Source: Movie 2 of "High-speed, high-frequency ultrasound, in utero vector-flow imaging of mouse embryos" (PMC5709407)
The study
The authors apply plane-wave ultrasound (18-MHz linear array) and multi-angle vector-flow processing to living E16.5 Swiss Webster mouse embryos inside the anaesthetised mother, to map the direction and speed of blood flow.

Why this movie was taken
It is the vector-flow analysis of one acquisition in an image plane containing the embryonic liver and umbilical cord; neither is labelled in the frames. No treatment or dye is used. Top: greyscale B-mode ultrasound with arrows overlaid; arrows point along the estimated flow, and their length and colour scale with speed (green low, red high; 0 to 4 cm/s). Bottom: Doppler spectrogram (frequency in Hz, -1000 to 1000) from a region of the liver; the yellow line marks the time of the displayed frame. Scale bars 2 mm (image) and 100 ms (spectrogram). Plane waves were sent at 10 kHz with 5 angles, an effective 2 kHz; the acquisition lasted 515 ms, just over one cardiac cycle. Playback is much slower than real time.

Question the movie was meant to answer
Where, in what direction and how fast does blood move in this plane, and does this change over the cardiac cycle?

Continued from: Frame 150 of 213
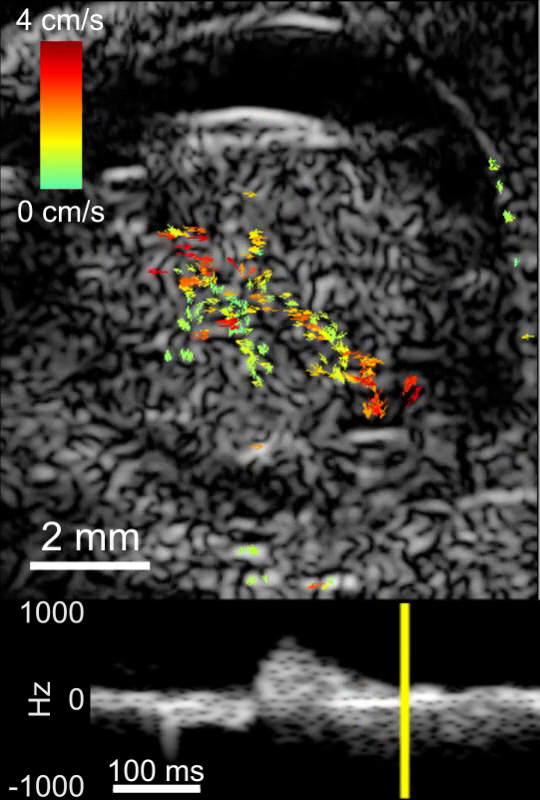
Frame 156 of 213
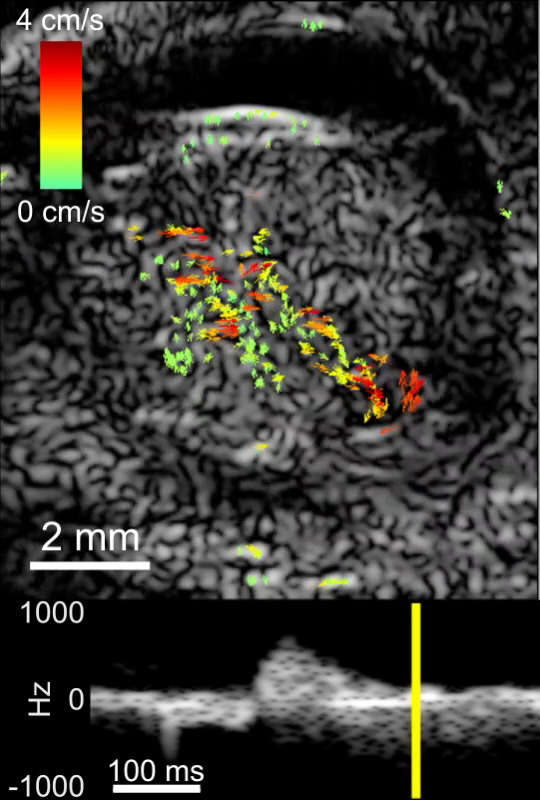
Slight tissue movement now probably adds to the blood-flow signal, about 120 ms after the liver pulse peaked. Over about 13 ms, slow vectors appear along the embryo's upper surface and on a boundary above it, while those on the deep reflectors persist or extend. Motion spread this widely, beyond any vessel, suggests breathing by the mother or movement by the embryo. The liver's strong near-zero Doppler band also shifts from slightly negative to slightly positive, by well under 1 cm/s, which would move tissue too little to see. This revives the tissue-motion explanation I weakened earlier.

In the probable hepatic branches, the deeper arms refill progressively at about 1 cm/s without a new pulse. They return along earlier paths, so blood probably contributes, but added tissue velocity could lift it above detection.

Blood in the deep vessel broadens into a patch at 3–4 cm/s as the adjacent reflector fades. A small plane shift could produce both, so renewed cord flow isn't established.

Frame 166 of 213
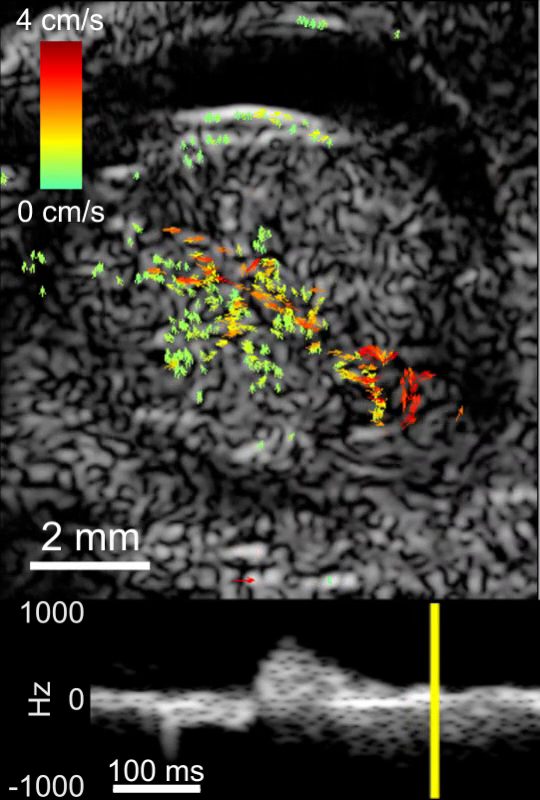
Slight tissue motion probably still adds to the blood signal in this late, post-pulse phase, about 165 ms after the liver's peak (my last two notes understated that interval). Over about 21 ms, slow vectors spread along the embryo's upper surface and appear in tissue beyond the hepatic branches, while the liver's strong near-zero band stays slightly positive, at roughly 0.5 cm/s or less. The vectors on the deep reflectors climb to 3–4 cm/s and turn sideways, then mostly vanish. Those reflectors stay put, so these speeds are false even if some motion is real.

The probable hepatic branches mostly carry slow flow near 1 cm/s, and their superficial transverse streams ease to about 2–3 cm/s. The strand's core quickens to 2–3 cm/s, yet its connection to the small vessel is progressively lost. With no new pulse, slight displacement of the vessel fits better than blocked flow. The deep vessel's stream lengthens at 3–4 cm/s, so its supply continues well beyond the liver's pulse.

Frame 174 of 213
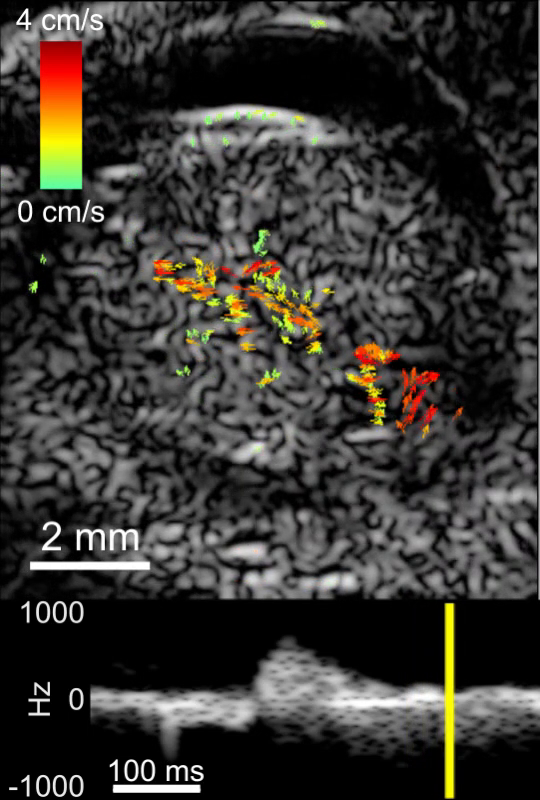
Slight tissue motion is probably subsiding about 185 ms after the liver's pulse peak, and with it goes much of the slow signal. Over about 17 ms the vectors on the deep reflectors vanish first, those along the embryo's upper surface thin, and the probable hepatic branches lose most of their deeper arms. The liver's strong near-zero band, slightly positive until now, falls back toward zero and dims. This shared loss suggests that added tissue velocity had helped make the deeper arms' slow flow visible, so their disappearance need not mean that those vessels stopped flowing.

What remains is mostly transverse, and the superficial arms rise from 2–3 to 3–4 cm/s in places. No new pulse accompanies this, and similar transverse readings appeared when beam-directed motion weakened before, so I doubt true acceleration.

The deep vessel and the near end of the small vessel keep reading 3–4 cm/s, which fits blood moving independently of the fading tissue motion.

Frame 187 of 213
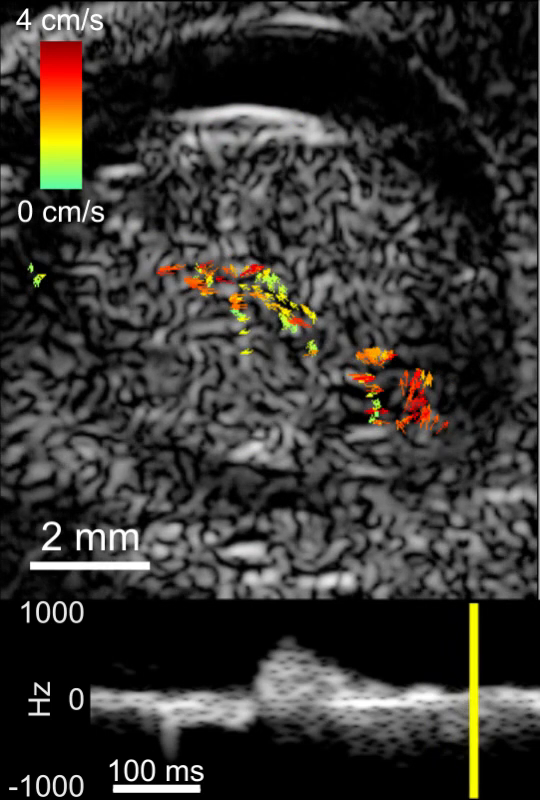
The sampled liver is now in its quiet phase, about 215 ms after the pulse peak, and tissue motion has largely subsided. Over about 28 ms, the remaining vectors vanish from the embryo's upper surface, while the probable hepatic branches lose their last deeper islands and steep superficial arm. This parallel loss again suggests that tissue motion had helped make slow flow detectable. Blood in the surviving oblique branch continues near 1–2 cm/s. The strong near-zero Doppler band stays dim, but broad negative shifts persist, so diastolic blood flow probably continues.

Blood in the deep vessel still reads 3–4 cm/s, and its scattered stream becomes more compact. The small vessel's near end eases to 2–3 cm/s while its narrow limb thins, so the pair still doesn't change in step.

The trace ahead shows no second negative spike for over 400 ms after the first. Unless the beat lasts longer, this favours tissue motion over regular atrial contraction as its cause.

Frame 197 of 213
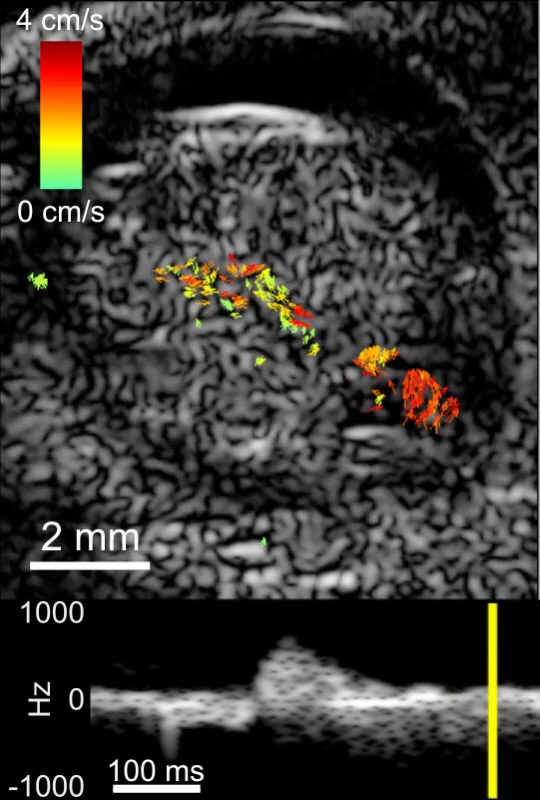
The liver stays in its quiet phase, about 235 ms after the pulse peak, while detected flow in the deep vessel expands. Over about 22 ms, its irregular stream fills progressively into a rounder lumen, nearly 1 mm across, with more even speeds of about 3–3.5 cm/s. It had a similar form before the pulse, so strong flow between liver pulses could suit umbilical venous return. The reflector just below it brightens meanwhile, so a small plane shift remains possible. Widespread tissue motion is a poor explanation, because only isolated slow vectors appear elsewhere.

Blood in the small vessel's near end continues at about 2–3 cm/s, but its narrow limb fades to a few vectors, so the two vessels still change separately.

In the probable hepatic branches, the oblique branch holds near 1–2 cm/s, while slow vectors increasingly mix into the superficial arms. The liver trace shows no matching change, which supports my doubt that their recent 3–4 cm/s readings were true acceleration.

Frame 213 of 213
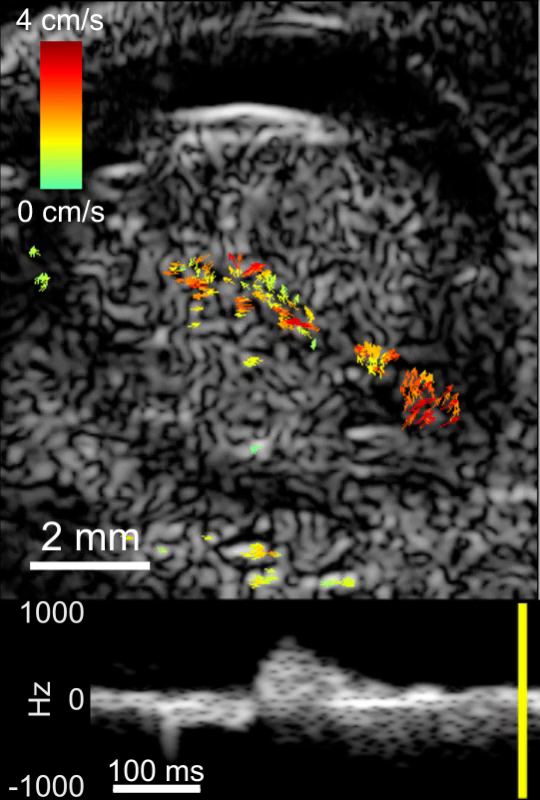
Placeholder

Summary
The embryo's heart drives blood through its body and, from general physiology, the placenta, whose oxygenated return enters the liver. Early on, detected blood runs mainly in an oblique strand and a deeper vessel, at about 1–3 cm/s. From about 40 ms, around the brief negative deflection at 50 ms, a branching pattern appears, probably hepatic vessels carrying flow near 1 cm/s. At about 150 ms the liver's pulse begins. It peaks near 185 ms at about 3 cm/s along the beam, probably ventricular ejection, while flow in the branches reorganises and steepens. The strand and small vessel nearly join, probably as one channel. The pulse wanes to below 1 cm/s by about 280 ms, and the branches fade, mostly by 400 ms, as slow flow and added tissue motion drop below detection. The deep vessel still reads 3–4 cm/s at the end (about 455 ms), when the map again resembles its start.

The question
Partly. Flow is located in a branching liver region, an oblique strand and a deeper vessel pair, mostly at 1–4 cm/s, and it does change over the beat. Frame 51 shows slow branches before the pulse, frames 71–93 their reorganisation and peak, frame 113 deceleration, and frame 213 the late, reduced map. The trace's change from negative to positive supports reversal of some beam-directed liver flow. Direction is less secure: transverse estimates are unreliable, and fast vectors on stationary reflectors show that some speeds are false. Vessel identity, cord or liver, artery or vein, remains unproven. One pulse cannot show that the pattern repeats.

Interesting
First, the heart appears slow. No second pulse begins within about 305 ms of the first, so the rate is below about 195 beats/min, and the stated cycle implies nearer 120. Embryos at this age usually beat faster, so anaesthesia, cooling or hypoxia may have slowed it. I'm confident of the interval, not the cause; longer recordings at varied anaesthetic depth and temperature would test it.

Second, the branches appear around the negative deflection, over 100 ms before the pulse. Atrial contraction sending a wave into hepatic veins could do this, but so could tissue motion; confidence is low. Simultaneous atrial M-mode and hepatic-vein Doppler over several beats would decide.

Third, the deep vessel flows strongly between liver pulses, and near frame 140 its neighbour points the opposite way. This suits umbilical venous return beside an artery, or one curved vessel; confidence is moderate for persistent flow, low for identity. Three-dimensional imaging with Doppler sampled in each vessel would test it.

